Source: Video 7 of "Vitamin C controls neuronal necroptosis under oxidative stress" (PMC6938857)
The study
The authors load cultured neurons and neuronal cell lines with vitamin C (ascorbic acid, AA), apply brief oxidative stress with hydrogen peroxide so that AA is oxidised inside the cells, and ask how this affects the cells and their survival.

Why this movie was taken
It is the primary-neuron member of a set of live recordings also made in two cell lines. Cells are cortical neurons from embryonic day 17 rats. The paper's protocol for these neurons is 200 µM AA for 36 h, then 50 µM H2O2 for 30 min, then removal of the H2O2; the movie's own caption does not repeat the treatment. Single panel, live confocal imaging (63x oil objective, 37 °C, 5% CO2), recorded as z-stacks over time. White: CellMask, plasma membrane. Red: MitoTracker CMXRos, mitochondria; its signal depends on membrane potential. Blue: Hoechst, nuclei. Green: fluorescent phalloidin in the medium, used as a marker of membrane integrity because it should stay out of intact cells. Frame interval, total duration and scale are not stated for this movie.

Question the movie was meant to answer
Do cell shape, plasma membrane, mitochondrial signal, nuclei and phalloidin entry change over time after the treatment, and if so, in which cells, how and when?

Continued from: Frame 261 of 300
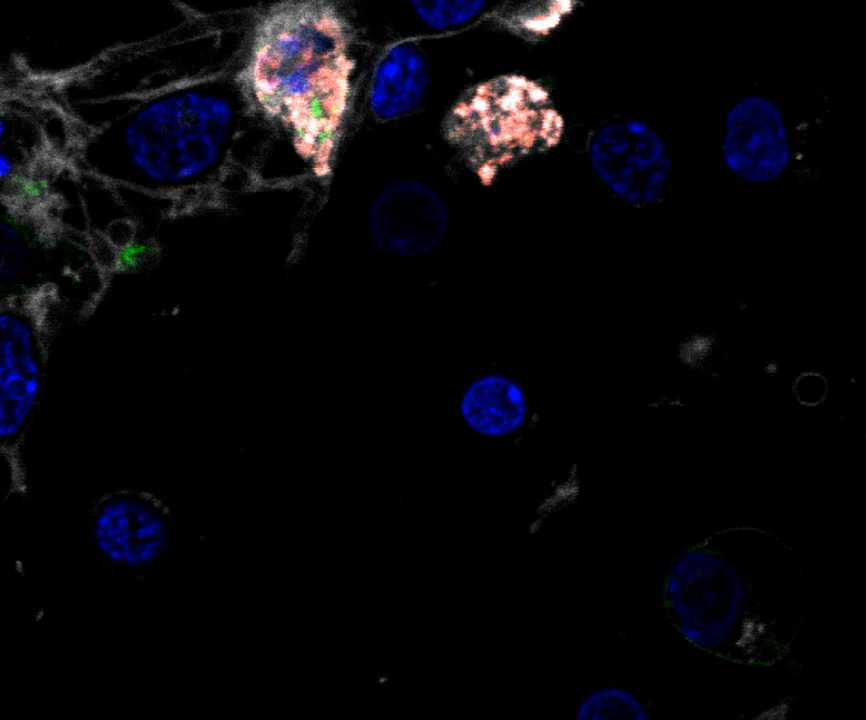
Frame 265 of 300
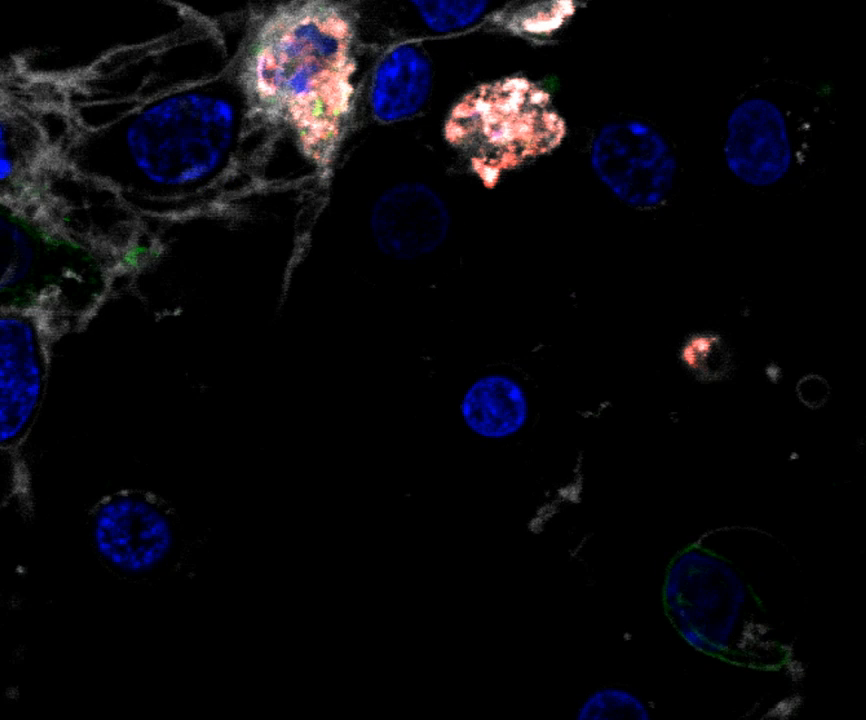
The tapered neuron's leak widens in a single recorded step: phalloidin goes from a faint partial rim to a sharper line around the soma, doubled along its lower edge, with roughly ten times the signal. It also crosses between the nucleus and the bulge and appears in traces over or beside the nucleus. The bulge's outer edge carries only thin CellMask, so the dye is probably labelling the original actin cortex, from which the membrane has lifted as a bleb. The nucleus stays dim without condensing, still fitting oncotic death. How fast this is in real time is unknown.

In the bundle, phalloidin increases through the cytoplasm around the dim nucleus up to a clear border, confirming a second leaking soma.

The section has probably shifted slightly toward the substrate, since more of the process below the flooded cell is visible. That could explain the MitoTracker-marked, nucleus-free fragment and the faint phalloidin spots near other cells, but not the cortical labelling alone. The pale round nucleus below the flooded cells still shows no phalloidin, and most other somata exclude it.

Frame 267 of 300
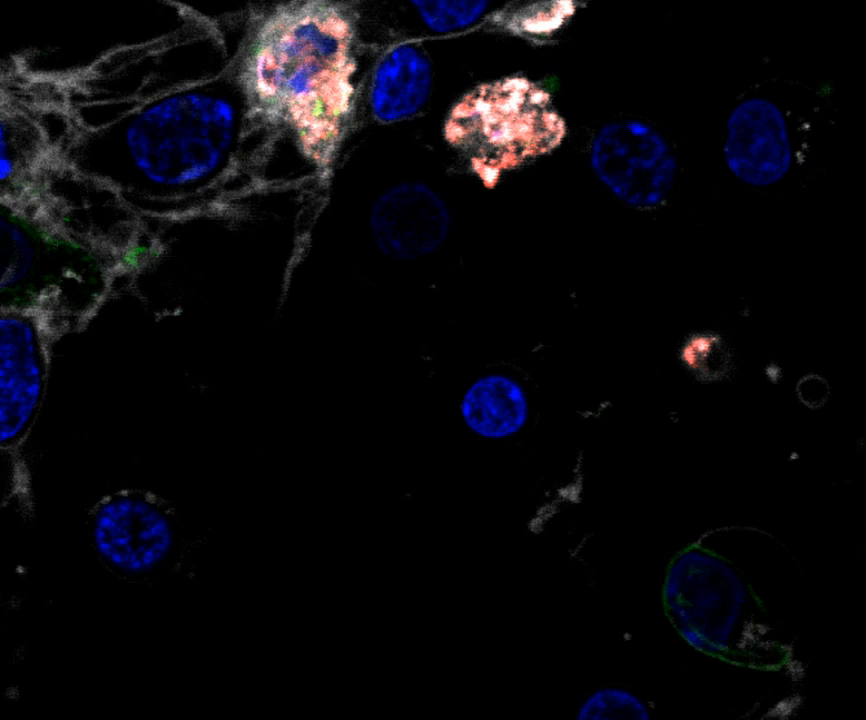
Neither leaking neuron changes, because these frames show one recorded time point held on screen. In the tapered neuron, phalloidin lies on the cortex beneath the lifted membrane. In the bundle, the second leaking soma has grainy cytoplasmic labelling, strongest along its border with the neurites, around a dim nucleus. The stillness says nothing about whether dye entry has finished.

The bundle does show how local the failure is. The neuron with the large nucleus, close to the leaking soma, still has phalloidin-free cytoplasm and clear Hoechst foci. Barrier loss therefore probably depends on each cell's own damage rather than on simple spread through contact.

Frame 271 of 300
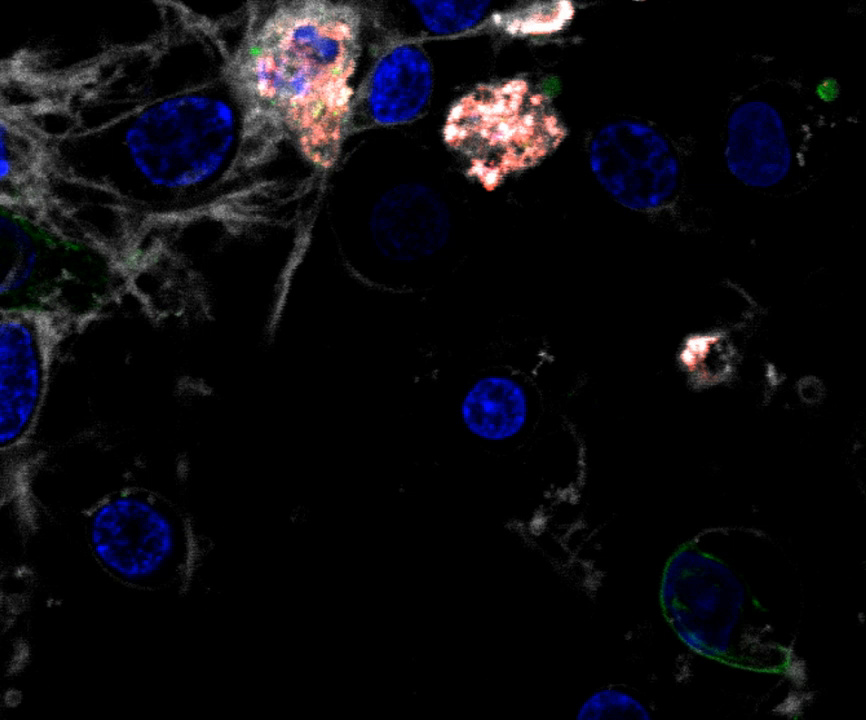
The neuron with the pale nucleus below the flooded cells is swollen but still closed to phalloidin. A wide, thin CellMask outline now stands off its round nucleus by about three quarters of a nuclear radius, enclosing a clear space; earlier, around frame 109, the gap was under a fifth. Neurites, cell bases and debris sharpen across the field together, so the section has moved toward the substrate, to about the level of frames 121–145. At that level the gap was still narrow and Hoechst two to three times brighter, so the swelling and the Hoechst loss are real changes that this shift reveals rather than creates. The nucleus itself is not enlarged, and it has not condensed. Water entry after failing ion pumping is the probable cause; the membrane is stretched but apparently holding, unless it leaks without accessible actin here.

In the tapered neuron, phalloidin makes a brighter, more continuous cortical line, while the lifted membrane still carries almost none. That supports actin binding beneath a detached bleb, with plane perhaps adding to the brightness. A small round body near the lobed-nucleus neuron brightens with phalloidin, probably its leaky bleb coming back into view. Most other somata still exclude the dye.

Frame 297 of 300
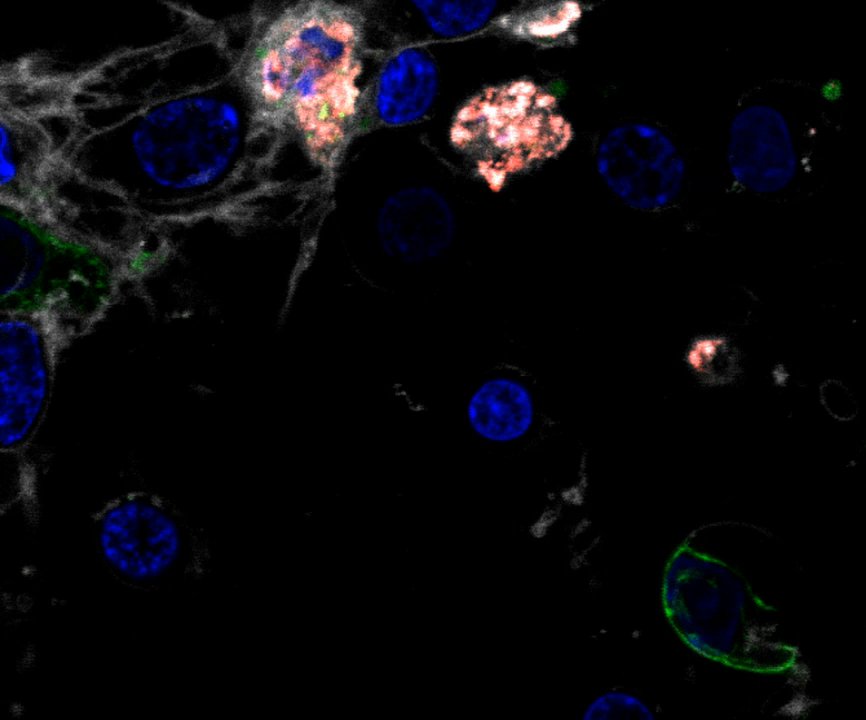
The two leaking neurons keep accumulating phalloidin without resealing or condensing. In the tapered neuron the cortical signal about doubles stepwise and extends further between nucleus and bulge, while the lifted membrane stays thin and nearly unlabelled and does not widen; its nucleus loses about a quarter of its Hoechst and becomes slightly smaller, not brighter. In the bundle, grainy labelling roughly triples through the second leaking soma and in the patch beside it. Neurites and cell outlines thin across the field, so the section has probably moved away from the substrate. Since labelling strengthened despite that reversal, continued dye entry and actin binding explain it better than plane.

The lobed-nucleus neuron's Hoechst falls by about a quarter, more than in most neighbours, and its outline is round and clear of the nucleus on one side. This could be early swelling, but a higher cut could contribute; only phalloidin traces lie beside it, not a labelled cortex.

The pale-nucleus neuron's outline fades with the section but still stands well away from a nucleus of unchanged size, so its soma remains swollen and unlabelled. Most other somata still exclude phalloidin, and no MitoTracker network returns: mitochondrial loss is widespread, swelling reaches some cells, and barrier failure is late and patchy.

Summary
Neurons depend on polarised mitochondria to make the ATP that drives ion pumping; when pumping fails, water enters and the membrane can rupture. The culture is mixed from frame 1: two CellMask-flooded cells already look dead, while most somata exclude phalloidin and a few carry strong MitoTracker. That signal is lost cell by cell: the elongated bundle neuron by about frame 31, the lobed-nucleus neuron by 49–61, the oval neuron by 67, the tapered neuron by 109. Around 97–127 the section is back at the level of frame 1 and the mitochondria are still missing, so focus is not the cause; the staggered loss also argues against uniform bleaching. Meanwhile Hoechst fades in the pale-nucleus neuron, whose outline then slowly moves away from the nucleus. The tapered neuron swells from about 211 and balloons by 251. Phalloidin enters the bundle soma by about 247 and reaches the tapered neuron's cortex at 253–261; both strengthen to 297. The tapered nucleus rounds, spreads and dims without condensing, resembling oncotic, necrotic death. The movie has 50 recorded time points, each held for six frames; real times are unknown.

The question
The movie answers this largely as an order of events. MitoTracker disappears first, in every neuron where it was clear (frames 1–109). Swelling follows in the tapered neuron (211–253) and, more slowly, in the pale-nucleus neuron (about 163–271). Phalloidin entry comes last and only in some cells: the bundle soma, then the tapered neuron (247–297). Most other somata still exclude it at the end. Some nuclei dim, but none that began intact clearly condenses. Apparent neurite gain and loss mostly follows focus, so retraction cannot be judged. The paper's two companion recordings in cell lines show the same order, with phalloidin-free bulges before entry in several cells, but they are not controls. The movie does not show that oxidised ascorbate is responsible: no control is shown, timing relative to treatment is unstated, and some cells were dead at the start. The paper's caption calls this necroptosis, but no marker here reports RIPK1 or MLKL. Illuminated CMXRos can itself depolarise mitochondria in other cells (PMC6009383), so imaging damage needs a control.

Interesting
First, the tapered neuron's swollen membrane carries almost no phalloidin while the cortex beneath is sharply labelled (265, 297). The membrane has probably detached from its actin cortex, and the bulge forms before the leak; I am fairly confident. Labelling ezrin and membrane with live actin imaging would show whether detachment causes leakage.

Second, the pale-nucleus neuron loses about four fifths of its Hoechst signal (1–297) and its soma swells, yet phalloidin stays out, while the small round neuron's Hoechst hardly changes. Plane and uniform bleaching do not explain this; chromatin decompaction or loss of dye binding before rupture might, with moderate confidence. Full z-stacks with tagged histone and a small impermeant DNA dye would separate chromatin change from early leakage.

Third, MitoTracker grains strengthen in dead cells after living-looking neurons lose theirs (109–297), and not merely because CellMask fades and unmasks them. Dye released by depolarised cells may bind exposed thiols, or dead cells may take up dye left in the medium; confidence is moderate. Washing out the dye, blocking thiols and imaging TMRM in parallel would test it.

